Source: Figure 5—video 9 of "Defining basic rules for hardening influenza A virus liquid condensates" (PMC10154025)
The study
The authors change temperature, the concentration of inclusion components, or the interactions between viral ribonucleoproteins (vRNPs) in influenza A-infected cells, and test what each does to the material properties of the cytosolic viral inclusions.

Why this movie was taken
It is the control with endogenous Rab11a levels, for comparison with cells overexpressing GFP-Rab11a. Human A549 lung cells expressing GFP were infected with PR8 virus, transfected with photoactivatable paCherry-NP, given DMSO (vehicle) and filmed live at 12-16 h post-infection. NP is the viral nucleoprotein, used as a proxy for vRNPs. This is the merged view: green is GFP alone, red is paCherry-NP, which fluoresces red after 405 nm activation. Activation is done in a chosen region; the red circle probably marks it, though the paper does not say so. The paper states 1 s per frame and about 2 min of imaging; the printed clock (apparently h:min:s) runs from 0 to 1 min 58 s. Scale bar 10 µm.

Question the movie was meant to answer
After local photoactivation, how does the paCherry-NP signal in the activated region and in the rest of the cell behave over time?

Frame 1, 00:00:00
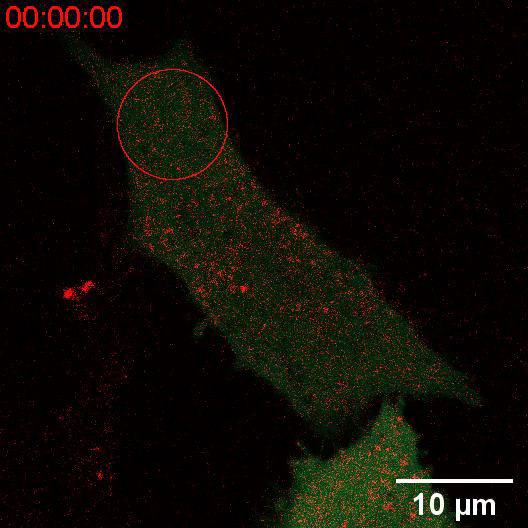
In this infected lung cell, influenza's genome segments, each wrapped in NP and carrying a polymerase, are made in the nucleus and exported to the cytosol. From other work, these vRNPs bind Rab11a on recycling-type membranes and gather near ER exit sites into liquid-like inclusions, where the eight segments are thought to meet before packaging. Such inclusions fuse, divide and exchange material [PMC6456594]. paCherry-NP tests that exchange: NP molecules switched on in one area become a traceable cohort, and their loss there and appearance elsewhere would report how freely vRNPs move when Rab11a is at its natural level.

The cohort does not appear to have been switched on yet. Inside the circle, about 9 µm across at one end of the elongated cell, the paCherry-NP channel is slightly weaker than in the adjoining cytoplasm, and no inclusions stand out there. Specks are denser along both margins and in the mid-cell, where one compact spot is already distinct. They are probably autofluorescence, detector noise or a little NP already activated, and they set a background that later signal outside the circle must exceed. GFP alone spreads evenly through the cell as a soluble protein should; it shows the cell's extent, not Rab11a or inclusions, and leaves the nucleus undefined. The neighbour simply holds more GFP. Bright clumps outside the GFP-filled cells cannot be assigned to this cell's vRNPs.

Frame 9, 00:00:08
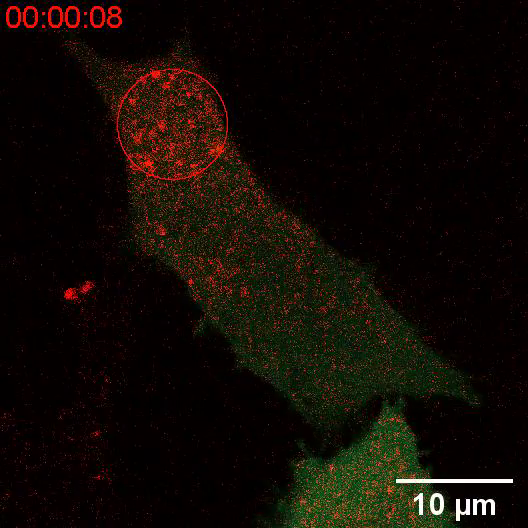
The cell now carries its traceable cohort: between 6 and 8 s, paCherry-NP lights up abruptly inside the circle, after staying flat until then, which confirms the circle as the activated region. The jump reports conversion of NP already there, not new synthesis or arrival. It reveals two pools: roughly ten spots, about a micrometre or less across, and a diffuse haze between them. The spots are probably vRNP inclusions that were present but dark, although paCherry-NP alone cannot prove that each holds complete vRNPs.

The haze already extends past the circle, into the cell's tip and the adjoining cytoplasm, and fades toward the far end. Free NP could diffuse several micrometres in a second or two, whereas large vRNPs should move much more slowly, so this is probably unassembled NP escaping; stray 405 nm light could also contribute. No new bright inclusions clearly appear outside yet, and whether the spots exchange material cannot be judged from this first moment.

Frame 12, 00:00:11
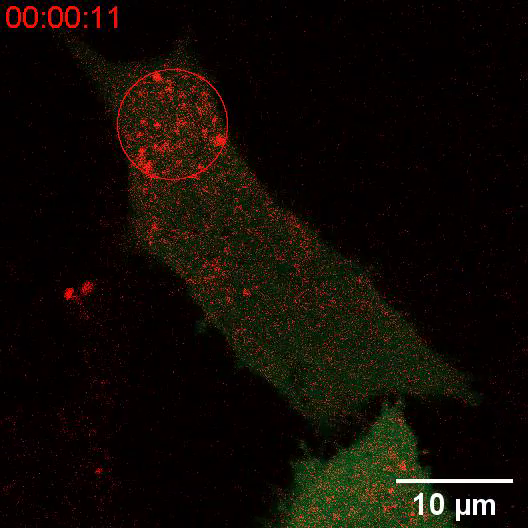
The activated NP is separating by mobility: a soluble fraction leaves the circle within seconds, while the inclusion-bound fraction stays. From 8 to 11 s the haze in the cell's tip loses about half its gain and thins inside the circle, so the spots stand out more sharply, while the far end, unchanged at 8 s, brightens by roughly a tenth. That far rise favours free NP diffusing through the cytosol over stray activation light or bleaching alone. GFP is a built-in comparison: it dims by about a tenth in the circle at 8 s, probably bleached by the pulse, and has almost refilled by 11 s, as a soluble protein would.

Several bright spots persist, as expected if their NP is held in vRNPs tethered to Rab11a membranes, but they are not rigidly fixed. The one at the cell edge shifts by a little under 1 µm along the margin, toward the tip, and the cluster on the opposite side, near the mid-cell, changes outline. Short transport steps or inclusions jostling together could explain this; three seconds cannot show fusion. Faint spots outside the circle persist too, but nothing was seen travelling to them, so they are not evidence of exchange.

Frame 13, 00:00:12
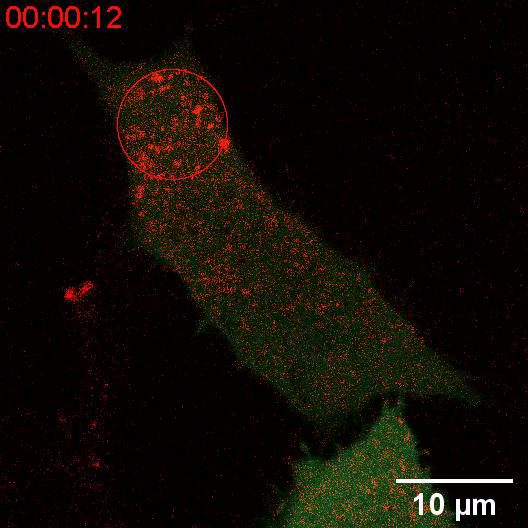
The inclusion-bound NP stays mostly local, but its carriers rearrange from one image to the next, about 1.6 s apart. The bright inclusion at the cell edge, which had just moved toward the tip, reverses by roughly 0.4 µm toward the mid-cell and now straddles the circle's boundary. That averages only about 0.2 µm/s, whereas single vRNP runs in other cells average 1.45 µm/s along microtubules [PMC3120830]. Confined jostling, a brief motor pull, or sliding on the ER, which inclusions are known to do [PMC10695400], would all fit better than a sustained run.

Inside the circle, small central spots fade while a brighter one stands out nearer the edge inclusion. This may be inclusions moving in and out of focus or coalescing; one step cannot separate these from noise.

On the opposite margin, the cluster dims as a spot becomes clearer about 2 µm beyond the circle. That could be an inclusion carrying activated NP out, but no path was seen and faint spots already lay there, so export remains a guess. The soluble haze changes little over this step.

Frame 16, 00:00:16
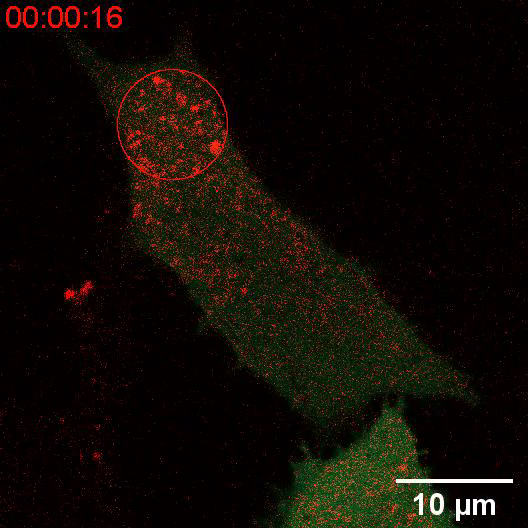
The inclusions stay mostly in the activated region while shuffling over short distances, as expected if their vRNPs are held on membranes that move in brief steps. The bright edge inclusion, which had been heading toward the mid-cell, now shifts inward from the margin by about 0.7 µm in 4 s and lies inside the circle. This change of direction argues against a sustained run out of the region and favours short back-and-forth steps or confined motion, while two other bright inclusions hardly move. Between those two, a faint spot brightens, probably by coming into focus or gathering material; no merger is visible.

On the opposite margin, the spot outside the circle appears about 1.4 µm farther away. That makes export of activated NP more plausible, but the spot was indistinct midway, so its identity is uncertain. A compact speck in the mid-cell persists in place, but it was already there before activation, so it is not a sign of arriving NP. The soluble haze changes little over these 4 s, so its redistribution has slowed.

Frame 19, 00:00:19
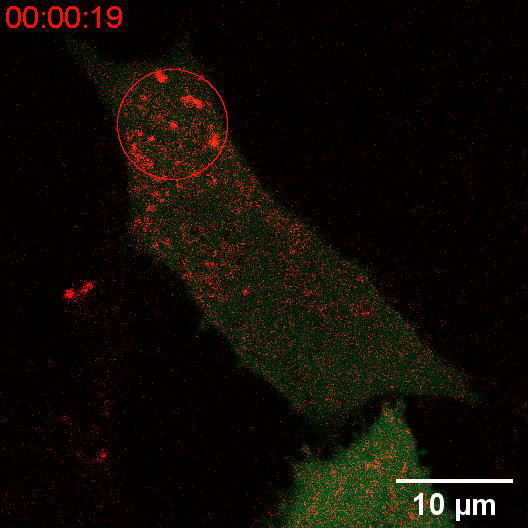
Neighbouring inclusions are now meeting, which is what liquid-like vRNP condensates could do if their carriers bring them together. Two bright spots that were about 1.3 µm apart at 16 s, and still separate at 17 s, appear at 19 s as one elongated, two-lobed body roughly 1.8 µm long. This could be early fusion, or simply docking or overlap in depth; it has not rounded up, so mixing of their NP is not shown.

The edge inclusion drifts about 0.5 µm toward the cell's tip and looks less compact, again reversing its earlier heading toward the mid-cell and fitting confined motion.

On the opposite margin, a string of faint spots briefly links the cluster to cytoplasm beyond the circle at 17 s, and several spots lie along that side at 19 s. This strengthens the case that small vRNP carriers leave there, but no single spot can be followed out. The mid-cell speck stays put. The haze between inclusions keeps thinning inside the circle, and the tip has lost most of what it gained at activation, so soluble NP is still draining while the bright spots hold theirs.

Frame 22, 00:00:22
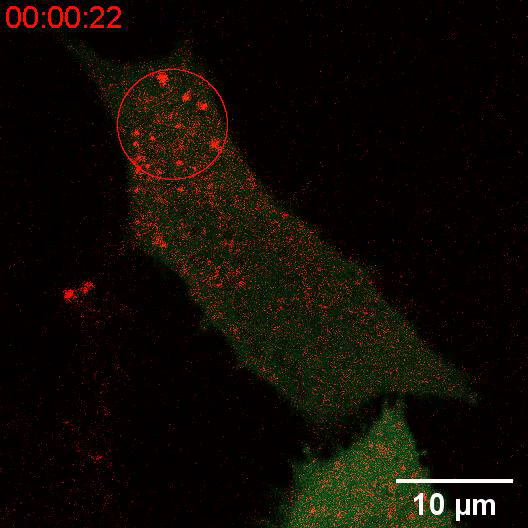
The two inclusions that met at 19 s did not fuse: by 21 s a gap is opening, and at 22 s they are two compact spots about 1.6 µm apart. The earlier "early fusion" reading should therefore give way to brief docking or overlap in depth. Contact alone evidently does not make these bodies merge, perhaps because their carriers pull them apart before the contents can mix, though splitting of a briefly joined body cannot be excluded.

The mid-cell speck, which had held its place since before activation, starts to move: it shifts about 0.8 µm toward the activated region between 19 and 22 s and grows fainter. A mobile vRNP carrier would do this more readily than a fixed autofluorescent body, though its label does not come from the activated cohort.

On the opposite margin, the blurred cluster now resolves into several small spots strung along the cell edge, probably separate vRNP carriers spreading out or coming into focus. About 5 µm beyond the circle on that side, a patch that was faint at 19 s is brighter at 21 and 22 s. Activated vRNPs may be gathering there, but no arrival is visible. The edge inclusion and the one nearest the cell's tip barely move, so the largest inclusions still retain their NP locally.

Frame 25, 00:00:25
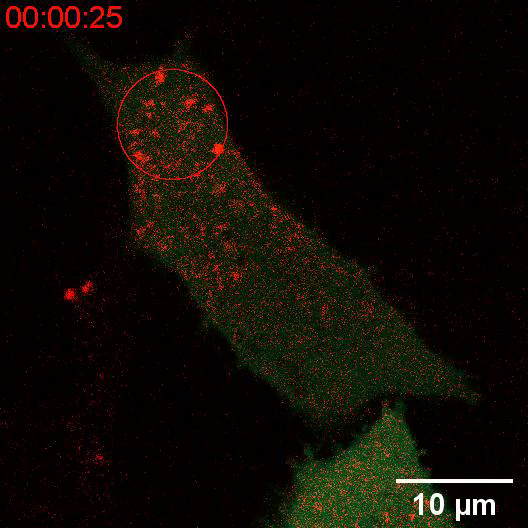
The inclusions inside the circle keep touching and parting without merging. The pair that separated by 22 s meets again as one streak about 2 µm long at 24 s, and is back to two spots about 1.6 µm apart at 25 s. A repeat this quick makes it more likely that these are carriers jostling along shared tracks or crossing in depth, and less likely that one droplet is splitting.

The mid-cell speck behaves differently. It finishes a shift of about 1.6 µm that began at 19 s, roughly 0.25 µm/s, and at 24 s lies about 0.9 µm from another faint spot. At 25 s a single compact spot replaces both and stands out about twice as strongly. Fusion could produce this, and so could better focus or newly arrived NP; the bodies were faint, so it is only a candidate.

The edge inclusion moves about 0.5 µm outward and toward the mid-cell, back onto the circle's boundary, and looks brighter and more compact, probably from better focus. The one nearest the tip stays put. Smaller spots turn over quickly: the opposite cluster draws into a patch, and a spot appears about 2 µm beyond the circle with no visible path. The patch I suggested was gathering vRNPs at 22 s has broken into scattered specks.

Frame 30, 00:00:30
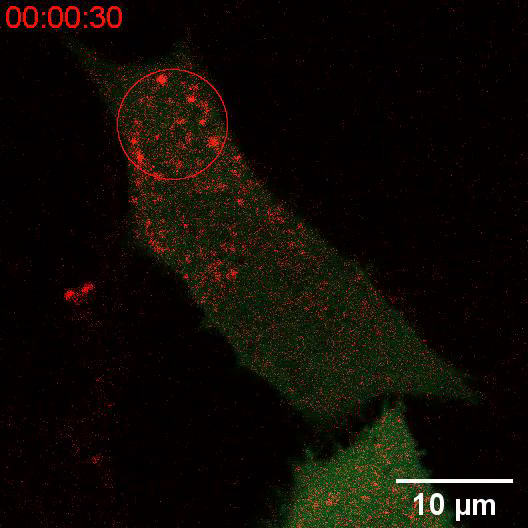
The inclusions now separate rather than pair up, which fits carriers that move independently. In the repeatedly touching pair, one member stays put while the other drifts about 1.3 µm toward the mid-cell over 5 s, widening their gap from about 1.6 to 2.2 µm. The drift is mostly in one direction, so it could be slow carriage on Rab11a membranes. It averages only about 0.3 µm/s, though, so it is no clear fast microtubule run.

The edge inclusion reverses again, moving about 0.7 µm inward and toward the tip, back inside the circle. As it moves, a small spot appears by 27 s just outside the circle, about 2 µm away along the same margin, and holds its place to 30 s. A fragment shed from the inclusion could explain it, but so could a carrier coming into focus; no bridge or path is seen.

Far along the opposite margin, small spots rearrange without a traceable carrier. The mid-cell speck and the largest inclusions persist, so most inclusion-bound NP still appears local.

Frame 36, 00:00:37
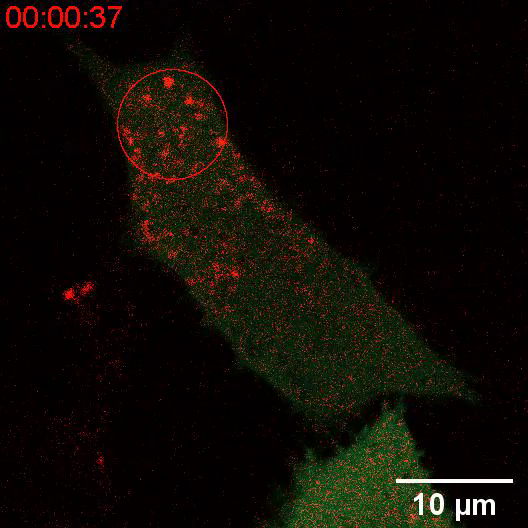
The inclusions continue confined, stepwise motion, and most of their NP stays in the activated region. The one nearest the tip, until now almost stationary, shifts in two small steps, about 0.4 µm deeper by 32 s and 0.5 µm sideways between 34 and 35 s, then stays there; even the brightest inclusion is therefore mobile, perhaps pulled by a motor or by shifting membrane. The edge inclusion moves about 0.6 µm outward, back onto the circle's boundary.

The drifting pair closes again: still about 2.2 µm apart at 34 s, it forms a broken streak at 35 s and lies about 1.5 µm apart at 37 s. This reversal weakens my 30 s suggestion of carriage toward the mid-cell. A spot near the tip inclusion sharpens gradually, probably entering focus.

Along the opposite margin, spots rearrange, and a curved patch stands out about 4.5 µm beyond the circle. It recurs near the earlier "not lasting" patch and near specks seen before activation, so I was too quick to dismiss that site. Since about 16 s it has brightened somewhat more than the cytoplasm around it, so some activated NP probably did reach it, though no arrival is seen. The mid-cell speck stays at the site it reached at 25 s.

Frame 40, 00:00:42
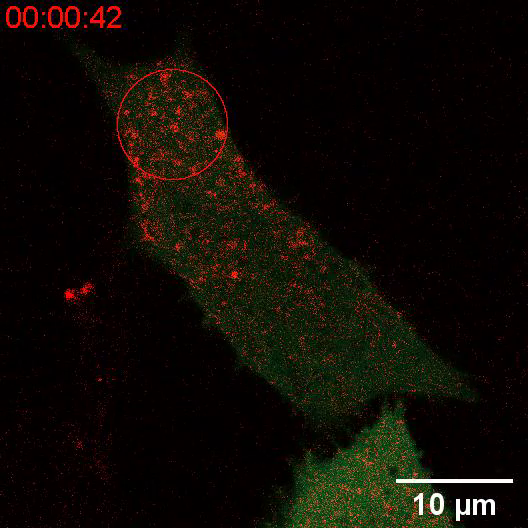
The inclusions now differ in how they hold together. The one nearest the tip, the brightest so far, stretches to about 1.5 µm at 38 s, is fainter by 40 s, and by 42 s is a small, dim spot about 0.6 µm closer to the tip. It may have been pulled apart into smaller carriers, which a liquid-like body would allow, or left focus; no fragment can be followed. Bleaching alone is unlikely, since the edge inclusion stays compact and even brightens at 40 s after a 0.6 µm step toward the tip between two images, about 0.4 µm/s.

The repeatedly touching pair also fades into faint patches, while central spots sharpen, so the inclusions are turning over or moving through focus.

Along the edge inclusion's margin, small spots line up beyond the circle, and a loose patch about 10 µm away, indistinct at 38 s, appears by 40 s and persists. Activated vRNPs could be reaching there, but that margin was already speckled before activation and no path is seen. The curved patch opposite blurs and then returns, which supports a lasting site.

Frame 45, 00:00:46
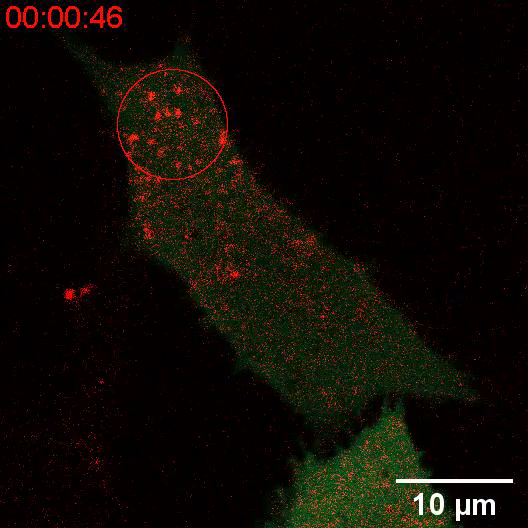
The inclusions regain their contrast while continuing to rearrange locally, so the activated NP had not been lost from them at 42 s. By 43 s, compact spots reappear across the circle, which makes defocus the better explanation for the earlier fading, and weakens my suggestion that the tip inclusion was pulled apart.

Near the tip, two spots about 1 µm apart at 43 s give way to one elongated spot at 45 s and one compact spot at 46 s. This is a candidate fusion, but one could have left focus, and earlier contacts here reversed. In the centre, a third spot appears between two others, leaving three spaced about 0.9 µm apart. Splitting or entry into focus could produce this; no parent can be followed.

The edge inclusion stretches briefly, then moves about 0.6 µm toward the mid-cell onto the circle's boundary. Outside, the curved patch changes shape but persists, supporting a lasting site, while the more distant patch becomes less distinct. No traceable export is visible.

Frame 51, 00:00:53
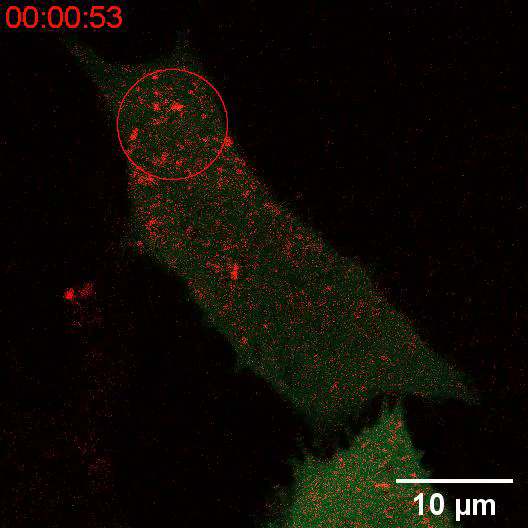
The inclusions remain mobile but hold their activated NP mostly nearby, probably because their carriers keep shuffling on local membranes and tracks. The three central spots lose their even spacing by 48 s, become two elongated bodies at 50 s, and at 53 s leave one bright, elongated body beside a fainter spot, about 1.8 µm apart. Coalescence could produce this, but the spots cannot be followed through the blur at 48 s, so docking or focus remain possible. Likewise, no compact tip inclusion stands out at 53 s, which leaves the candidate fusion there unsupported.

The edge inclusion fades at 48 s, then a spot sits just outside the circle from 50 to 53 s, about 0.5 µm beyond its 46 s position. If it is the same inclusion, it has crossed the boundary by a small step, not a long run.

The mid-cell speck broadens at 50 s and becomes a brighter streak about 1.3 µm long by 53 s. It may be gathering vRNPs, or turning or entering better focus; no arrival is visible. The curved patch loosens but persists.

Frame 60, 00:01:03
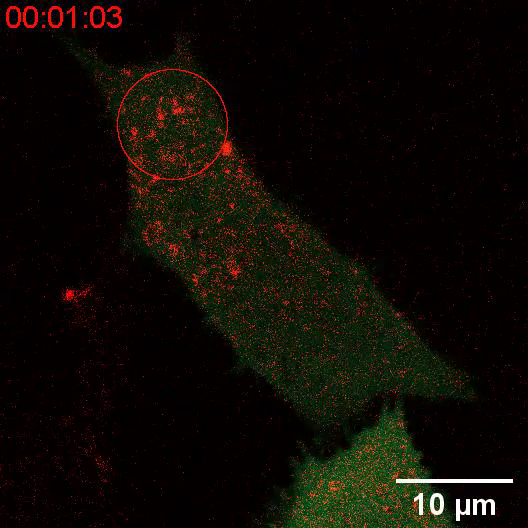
The vRNP inclusions persist as separate bodies within the activated region for another 10 s, so proximity still does not lead to lasting fusion. The brightest central body barely moves, while its neighbour shuffles: their spacing widens from about 1.8 to 2.2 µm by 58 s, then closes to 1.5 µm with both still distinct. The inclusion on the opposite side of the circle also holds its place.

The edge inclusion sharpens and brightens by 58 s, then shifts about 0.5 µm along the margin toward the mid-cell, mostly between 59 and 61 s. It may be gathering vRNPs or coming into focus; its slow step fits tethered, intermittent movement.

About 6 µm beyond the circle, a small spot appears by 56 s and recurs nearby through 63 s, beside the curved patch, now almost ring-shaped. Activated NP could be reaching this area, but no arrival path is visible. The mid-cell streak shortens by 55–56 s and later dims, which weakens my suggestion that it was gathering vRNPs.

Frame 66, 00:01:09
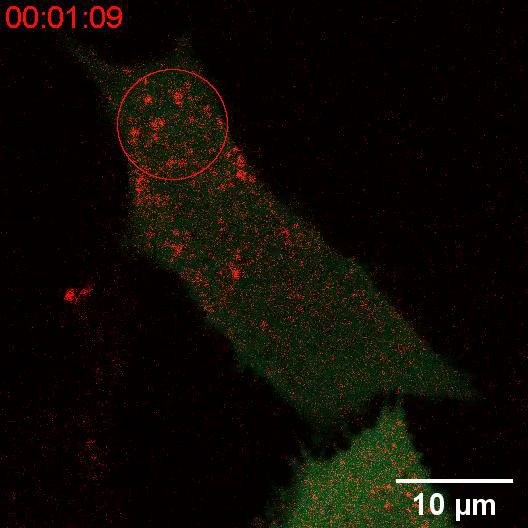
An inclusion carrying activated NP now leaves the activated region and can be followed doing so, the clearest sign yet that vRNPs, and not just free NP, can exit. The edge inclusion steps about 0.7 µm along the margin between 63 and 64 s, then a little further by 66 s, ending outside the circle. Such short, uneven steps would fit motor pulls on a Rab11a membrane.

A spot already faintly present about 1.7 µm ahead brightens at 64 s, while the edge inclusion dims at 68 s. By 69 s several spots form a chain there. The inclusion may be breaking up or passing material along, but without a visible bridge, focus change remains possible.

Inside the circle, the brightest central body breaks up or leaves focus, so its stability to 63 s did not last. Its neighbour sharpens at 66 s, then fades into smaller spots. Further out, the ring-like patch loosens, yet the spot beside it and the mid-cell speck persist, suggesting longer-lived sites whose activated NP is of unknown origin.

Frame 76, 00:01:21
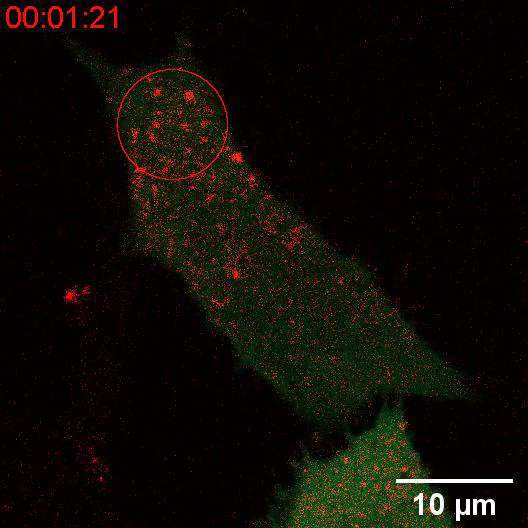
The exported inclusion stays outside the activated region and becomes compact again, so its vRNPs were probably not lost. The chain along the margin condenses between 71 and 74 s into a bright body, about 1.4 µm beyond the circle by 81 s, with a fainter second spot roughly 2.2 µm further on that holds still from 77 s. Their spacing and order resemble the two spots seen at 66 s, both somewhat farther out by 74 s, so the chain was probably two carriers blurred together. That weakens my suggestion that one inclusion was breaking up, although neither body can be followed through the chain.

Near the tip, two adjacent spots at 72 s become one elongated body at 74 s, then a single compact spot at 77 s that is still compact at 81 s. This is the best fusion candidate so far inside the circle, as a liquid condensate would round up, though one spot leaving focus remains possible. The central body brightens at 71–74 s, then fades into small spots.

Further out, the curved patch shrinks to a spot by 74 s and is scattered by 81 s, so that site is not permanent. The loose patch about 9 µm away recurs without a visible arrival path.

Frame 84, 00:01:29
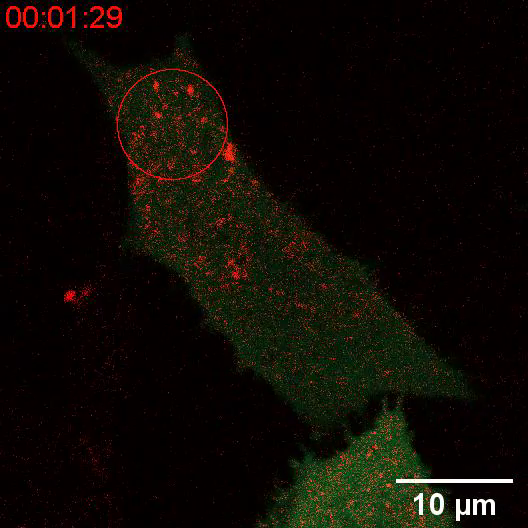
The inclusion that left the activated region now backs up, so its export was another short excursion, not the start of a sustained run. Over 8 s it drifts about 0.7 µm back along the cell margin and halves its distance from the circle. A carrier that switches between opposing motors, or stays loosely tethered to local membrane, would do this.

The inclusion dims at 84 s, broadens by 85 s, and by 87–89 s is its brightest in this interval, stretched to roughly 1.7 µm along the margin at 89 s. Better focus or a change in its shape could explain this. Uptake of the spot ahead is unlikely: that spot fades by 84 s but is still faintly in its old place at 89 s, about 2.9 µm away.

The tip body stays compact, but a smaller spot lies about 1 µm from it from 84 to 87 s, so the fusion I suggested remains unproven. A central spot edges about 0.6 µm tipward from 85 to 89 s while other small spots fade. The mid-cell speck persists, with clumps beside it by 89 s but no traceable arrival.

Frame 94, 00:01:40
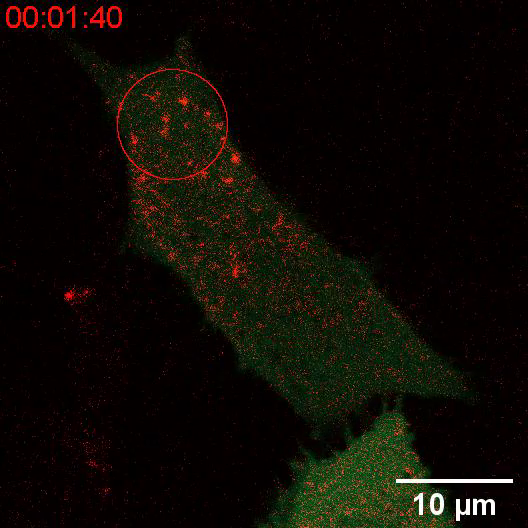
The exported inclusion reverses again, so its carrier probably stays on a short leash near the cell margin, neither returning home nor running away. It stretches along the margin at 90 s and compacts at 92 s. By 93–95 s it is drawn into a thinner streak reaching back to the circle's boundary. At 97 s the main body is compact again, and by 98 s a smaller spot sits on the boundary about 1.3 µm from it. This stretch-and-separate sequence is the best candidate for fission so far: a liquid inclusion pulled by two carriers would do it, although neighbouring spots overlapping along the margin could look the same. By 100 s the main body lies about 0.7 µm farther from the circle than at 89 s. Another spot, distinct from 95 s, sits about 2 µm away; nothing shows where it came from.

The tip body draws out into a streak by 93 s, then is compact by 100 s, about 1.1 µm deeper into the cell. A deformable condensate would recoil like this, though overlapping carriers could mimic it.

The mid-cell speck persists, but the clumps beside it thin out. Patchy signal remains along both margins beyond the circle, with no traceable arrival.

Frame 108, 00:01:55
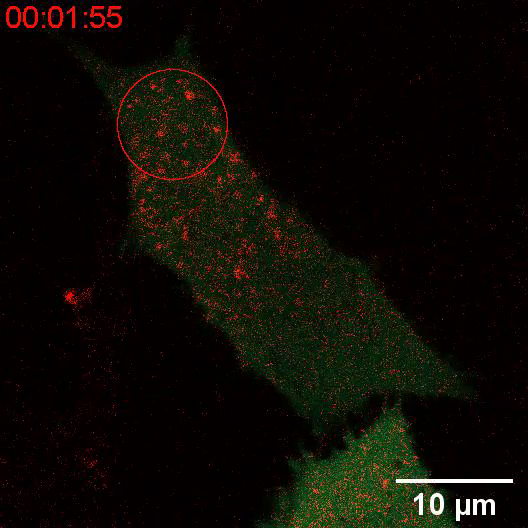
The exported inclusion stays outside the activated region but loses its compactness, so its vRNPs may be dispersing among smaller carriers. It dims by 102–105 s, regains contrast at 108–111 s, and by 113–115 s is a loose patch near its 100 s position. Several small spots now dot the same margin, to roughly 8 µm beyond the circle. This reopens the breakup I doubted at 81 s, although no spot can be traced back to the inclusion and defocus could contribute.

The tip body behaves differently: it is compact at 105 s, stretched at 106 s, then compact again through 115 s, about 0.6 µm nearer the tip than at 100 s. That fits a cohesive, deformable inclusion on a back-and-forth carrier, but does not establish fusion. Central spots turn over, and the mid-cell speck holds its place.

Nearly two minutes in, the activated region has lost its dominance. At 8 s its mean paCherry-NP signal was about 1.8 times that of the cytoplasm just beyond it; now the two are almost equal, although the circle was the dimmer of the two before activation. Uniform bleaching would not change that ratio much, so NP has probably left, partly as haze and partly on carriers. The far end gains no lasting signal and few distinct spots, so exchange appears partial and mostly short-range.

